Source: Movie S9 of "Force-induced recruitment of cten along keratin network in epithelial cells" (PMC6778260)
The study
The authors stretch epithelial cells in culture with a micrometre-sized glass needle and film how fluorescently tagged tensin-family proteins and cytoskeletal proteins behave. The needle is placed on a neighbouring sacrificial cell and pulled away, so strain reaches the filmed cell through cell-cell contacts; the needle does not touch the filmed cell.

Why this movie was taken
It follows keratin 18 and cten (tensin 4) together in a cell subjected to large strain. The cells are most likely MDCK (dog kidney epithelial) cells expressing mEmerald-keratin 18 and tomato-cten; the line is not stated for this movie. Three stacked panels show the same region: top, keratin 18 (labelled K18, grey); middle, cten (grey); bottom, merge with keratin 18 green and cten red. Live spinning disk confocal, 40x objective, 37 °C. The printed clock (probably minutes:seconds) runs from 00:00 to 09:50 over 60 frames, about 10 s apart. When the needle was moved relative to 00:00 is not stated. Scale bar length is not given for this movie.

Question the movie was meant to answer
How do the keratin 18 and cten signals change over time, in shape, position and brightness, and how do they compare with each other?

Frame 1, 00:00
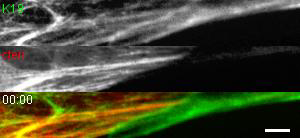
These epithelial cells resist being pulled apart by a shared skeleton. Keratin 18, paired with a type II keratin such as keratin 8, forms tough, extensible filaments that desmosomes link from cell to cell, while actomyosin carries active tension to adherens junctions and focal adhesions. Cten normally sits at focal adhesions, where it binds integrin tails; unlike its larger relatives it lacks the amino-terminal actin-binding region. The experiment asks where cten goes when strain arrives through cell-cell contacts, and whether it follows keratin.

The cell already looks heavily strained: keratin bundles run nearly parallel along its long axis and gather around a dark oval, probably the nucleus. Cten lies in long, continuous strands along the same axis rather than in short adhesion-like plaques. One thick bundle near the nucleus carries both proteins strongly, but some cten strands are only weakly matched by keratin, so the overlap is partial, and at this resolution it cannot prove binding.

Cten stops abruptly while keratin continues into a drawn-out process containing only faint cten. This boundary is probably a junction with a neighbour expressing little tagged cten, though a cten-poor part of the same cell is possible. Without a pre-stretch frame, I can't tell whether strain created the strands.

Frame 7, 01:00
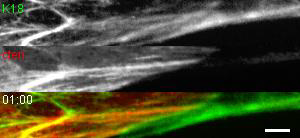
The strained cell is lengthening along the pull axis, and the deformation is graded along it. The thick perinuclear bundle, the keratin vertex hugging the nuclear end and the tip of the main cten strand advance in a ratio of roughly 2:3:4, in small steps with no sudden snap, and the cten boundary moves farther still. Either continuing needle motion or viscoelastic creep under a held load could do this.

Around the nuclear tip, the keratin bundle becomes brighter and better defined, and cten strengthens along the same bundle, while diffuse cten in the cytoplasm falls by roughly 10-15%. Filaments are probably being drawn together under tension, and some cten may be moving from the cytosol onto them. Thinning of the stretched cell or a small focus change could also lower the diffuse signal, and one minute is short for new synthesis. Cten still follows some strands where keratin is weak.

The cten boundary advances without breaking from the keratin-rich process, supporting an intact, load-bearing junction there.

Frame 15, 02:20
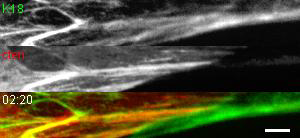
The strained cell keeps lengthening along the pull axis, without a snap or recoil, but more slowly than in the first minute, as expected if creep is running down or the needle is slowing. The gradient persists: the end of the main cten strand advances about one and a half times as far as the keratin vertex at the nuclear tip, so the stretch between them still grows.

Keratin sharpens into a bright cage around the nuclear end but falls by about a quarter just ahead of it, where the main cten strand stays continuous and almost unchanged in brightness. Cten therefore doesn't simply mirror keratin density; some of it may lie on actin-rich or keratin-poor bundles, though actin is not labelled. Short oblique cten strands also emerge where that strand meets the nuclear bundle, suggesting filaments are being gathered and aligned there.

Below the main strand, a cten-poor oval becomes clearer, probably cytoplasm exposed between strands or an organelle entering focus. The cten boundary advances with the keratin-rich process still attached.

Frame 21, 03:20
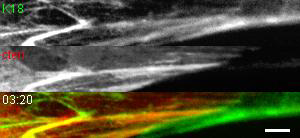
The strained cell is still lengthening, and the strain remains graded: the thick keratin-cten bundle beside the nucleus barely moves, the keratin vertex advances modestly, and the tip of the main cten strand advances about twice as far. Anchored near the nucleus and drawn out at the junction, the cell extends gradually, and either slow needle motion or viscoelastic creep still fits.

Keratin along the nucleus's upper flank dims slightly, while the load-aligned bundle below stays strong. Tension may be concentrating in that bundle, though a focus shift could contribute, since the nuclear outline in the cten signal also softens.

Just ahead of the vertex a weak spot is developing. Keratin there keeps thinning, and by 03:20 the main cten strand, steady until then, also dims and pinches by about a tenth, though it is still continuous. Filaments may be sliding apart or breaking there. The cten-poor oval below narrows into a streak between the strands. The cten boundary keeps advancing without detaching from the keratin-rich process.

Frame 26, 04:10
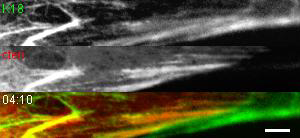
The cell has lost one of its load-bearing bundles. Just ahead of the nuclear tip the main cten strand is clearly necked at 03:30, open by 03:40 and down to the diffuse cytoplasmic level by 03:50, and keratin 18 drops away in the same place over the same half-minute. The two ends separate in opposite directions. The perinuclear stump and keratin vertex recoil toward the nucleus, giving back about a quarter of their earlier advance, while the far piece moves along the pull axis and shortens by about 6%. This argues for rupture of a tensed bundle rather than a focus change. About half of the gap's widening between 03:40 and 04:10 comes in the first ten seconds, as expected when stored elastic tension is released against viscous cytoplasm.

The break lies where keratin had already thinned by 02:20, probably a weak point. Cten stays bright on both pieces, so it is not shed at once when tension drops. Diffuse cten still fills the gap and the lower strands still run past it, though dimmer near the stump, so the cell itself has not torn. They and the intact junction probably now carry more load. The cten boundary keeps advancing at about its earlier speed. Whether actin broke too can't be told here.

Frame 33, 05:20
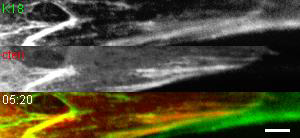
The broken bundle is now in the slow phase of relaxation, while the rest of the cell goes on being drawn out. The gap widens unequally: the perinuclear stump and its keratin vertex slip only slightly farther toward the nucleus, whereas the far piece's broken end moves steadily along the pull axis. That end travels only slightly farther than the piece's opposite tip, so the fragment is mostly carried with the junction and shortens by a few per cent, as a bundle with some residual elastic or contractile tension would. Its broken end also splits into strands, and a small keratin patch there becomes more compact.

Cten remains bright on the stump and the fragment. No new continuous strand bridges the gap, so repair isn't evident.

The lower cten strands that ran past the gap from the stump are now fading toward the diffuse level, although some keratin strands remain there; they may have slackened or parted too. The strand along the cell's lower margin stays strong and probably carries more of the load. Cten tips along the boundary keep advancing, with keratin increasingly outlining that edge, probably because load is focused on an intact junction.

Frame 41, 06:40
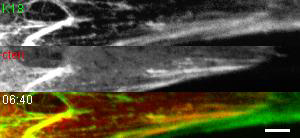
The broken bundle is still retracting, slowly and steadily, while the junction side of the cell is pulled onward more slowly than before. The stump and its keratin vertex slip a little farther toward the nucleus. The far fragment's broken end again travels somewhat farther along the pull axis than its junction tip, so the fragment keeps shortening by residual elastic recoil or contraction. Its frayed strands draw closer together and the lower one fades, while the keratin patch moves with the cten end, suggesting the two are mechanically coupled.

The proteins now diverge beside the nucleus: cten fades from the finer strands next to the thick stump bundle, although keratin strands remain there. Cten may be leaving filaments that lost tension, but focus or bleaching could contribute.

The same happens below the gap, where the lower cten strands have sunk to the diffuse level while a keratin strand persists. In the gap, a sparse keratin mesh around a dark oval becomes clearer without matching cten strands, more likely leftover network than repair. The strand along the lower margin, nearer the junction, still carries both proteins and the cten boundary keeps advancing, so load probably continues to pass through it to the junction.

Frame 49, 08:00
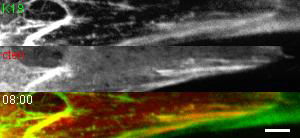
The broken bundle is close to mechanical equilibrium, while the junction side of the cell is still carried along the pull axis. The stump and its keratin vertex slip only slightly toward the nucleus. The far fragment's broken end now travels about as far as the cten boundary, so shortening has nearly stopped and the fragment mostly rides along with the junction. Most of its stored tension has probably been spent, while slow needle motion or creep continues elsewhere.

The frayed broken end draws together into a single tapered cten wedge, as slack strands might when they collapse onto the bundle. The accompanying keratin patch moves with it but becomes more diffuse, so the two proteins stay coupled in position without matching in density. Keratin ahead of the stump is reduced to short filaments and specks, and no strand bridges the gap, so repair still isn't evident. Keratin and cten persist along the lower edge, which probably carries the remaining load.

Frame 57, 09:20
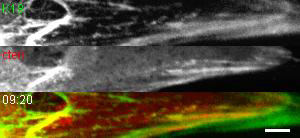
The stump has essentially reached mechanical rest, but the junction side of the cell is being drawn out faster again. The keratin vertex holds its place beside the nuclear tip. The cten boundary, which had been slowing, speeds up to roughly twice its earlier rate late in this interval, and the fragment's broken end follows, so the gap widens almost wholly because its far side moves. Creep under a constant load should only slow down, so this points to renewed needle motion or to the loss of another restraint; the movie can't separate them.

The proteins differ locally. Beside the stump tip, grainy cten becomes more conspicuous where keratin is sparse. Cten may be dispersing from slack filaments, or crumpled actin may be gathering there; a focus change is also possible. Cten remains strong on the stump, so any loss is partial. The broken wedge dims and loses its sharp edge, while its keratin stays diffuse.

At the junction, the cten boundary becomes rounder, with short oblique streaks and keratin along it, probably as load is redistributed across a still-intact contact. No bridging strand or repair is visible.

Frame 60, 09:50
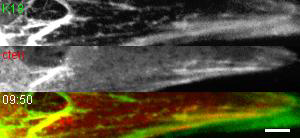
The cell ends the movie with its junction side still being drawn out, at close to the renewed faster pace. The far fragment's broken end, its keratin patch and the cten boundary all advance by similar amounts, so the fragment is being carried with almost no further shortening. The stump has stopped recoiling; its tip and the keratin vertex even edge slightly forward along the pull axis, perhaps because remaining strands or the cytoplasm still pass on some of the pull. The drive therefore outlasts elastic recoil.

Cten stays strong on the stump and along the fragment and lower margin, about six minutes after the break, so losing tension did not quickly strip it from the bundles. The stump is too bright in the display to exclude a small loss, and diffuse cten in the gap is about 10-15% higher than just after the break, so some may have been released. Keratin travels with cten but differs in density, and the neighbour's keratin-rich process still lacks comparable cten. That supports mechanical coupling, perhaps through shared bundles, without proving binding. The gap holds diffuse cten and sparse keratin fragments with no new bridging bundle, so the cell remains intact but unrepaired there.

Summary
Keratin 18 bundles and cten-rich strands run along the pull axis between the nuclear region and a cell-cell contact, so strain entering at the contact is probably shared among several parallel bundles. From 00:00 to 03:20 the cell lengthens at a falling rate and in a graded way: the thick perinuclear bundle moves about a third as far as the tip of the main cten strand, and the nuclear keratin vertex a little over half as far. Keratin forms a sharper cage around the nuclear tip but thins just ahead of it. There the main cten strand necks from 03:20 and is parted by 03:50. The stump recoils toward the nucleus and the far fragment moves the other way, quickly and then slowly, as expected when elastic tension relaxes against viscous surroundings. The lower cten strands below the gap fade to the diffuse level by 06:40, while the strand along the lower margin and the contact hold, so the cell does not tear. The stump is at rest by about 08:00, but the junction side, which had been slowing, speeds up again after that, which suggests renewed pulling or a lost restraint. No bridging bundle forms by 09:50.

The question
The movie answers this partly. Cten and keratin share the thick perinuclear bundle (00:00, 02:20), fail together at one spot and retract together (03:20 to 05:20), and both persist on the stump to 09:50. They therefore move as coupled structures, but their densities differ. Cten is continuous where keratin thins (02:20), keratin strands beside the stump and below the gap lose cten (06:40), the fragment's keratin patch becomes diffuse beside a compact cten wedge (08:00), and the neighbour's keratin has little cten, perhaps from low expression. Diffuse cten falls by about 10-15% as the bundle brightens in the first minute, and rises by a similar amount in the gap after the break, as exchange between cytosol and loaded bundles would produce; changing cell thickness or focus could do the same. In a companion movie labelled for the same proteins, cten begins diffuse and forms streaks toward the pulled side within about a minute. A review that cites this study's authors says cten rapidly accumulates along tension-bearing keratin fibres (PMC12383349). This movie fits that, but without a pre-stretch frame or an actin label it cannot itself show recruitment or binding.

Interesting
1. The bundle breaks where keratin had already thinned more than a minute earlier, whereas cten there dims only in the last half-minute. Local keratin loss may mark a weak point, or actin may have failed first. The coincidence is clear, but cause is uncertain from one event. Imaging actin and keratin together in many stretched cells, with keratin 18 depleted or the bundle cut by laser, would test it.

2. Cten stays on the recoiled stump for about six minutes, yet leaves finer and lower strands within about three and appears as grains near the stump tip. There may be stable and tension-sensitive pools, or the stump may still carry load. In another stretching movie of this study, with one unnamed label that is probably cten, a strand at the cell edge brightens under pull and then fades over about five minutes once the cell slackens, so slow release is plausible. The pools are a guess. Photobleaching recovery on taut and severed bundles would compare exchange rates.

3. After recoil, the keratin cage looks rounder, its upper flank dims, and fine keratin filaments cross the nuclear area from about 04:10. Released tension may let the nucleus relax beneath a slackened cage; in stretched MDCK tissue, modelling indicates that bundled keratin compresses the nucleus (PMC13558057). I am only moderately sure, since the cage also shifts sideways partly out of view and a focus change could reveal filaments. Three-dimensional imaging with a nuclear label before and after severing would decide.

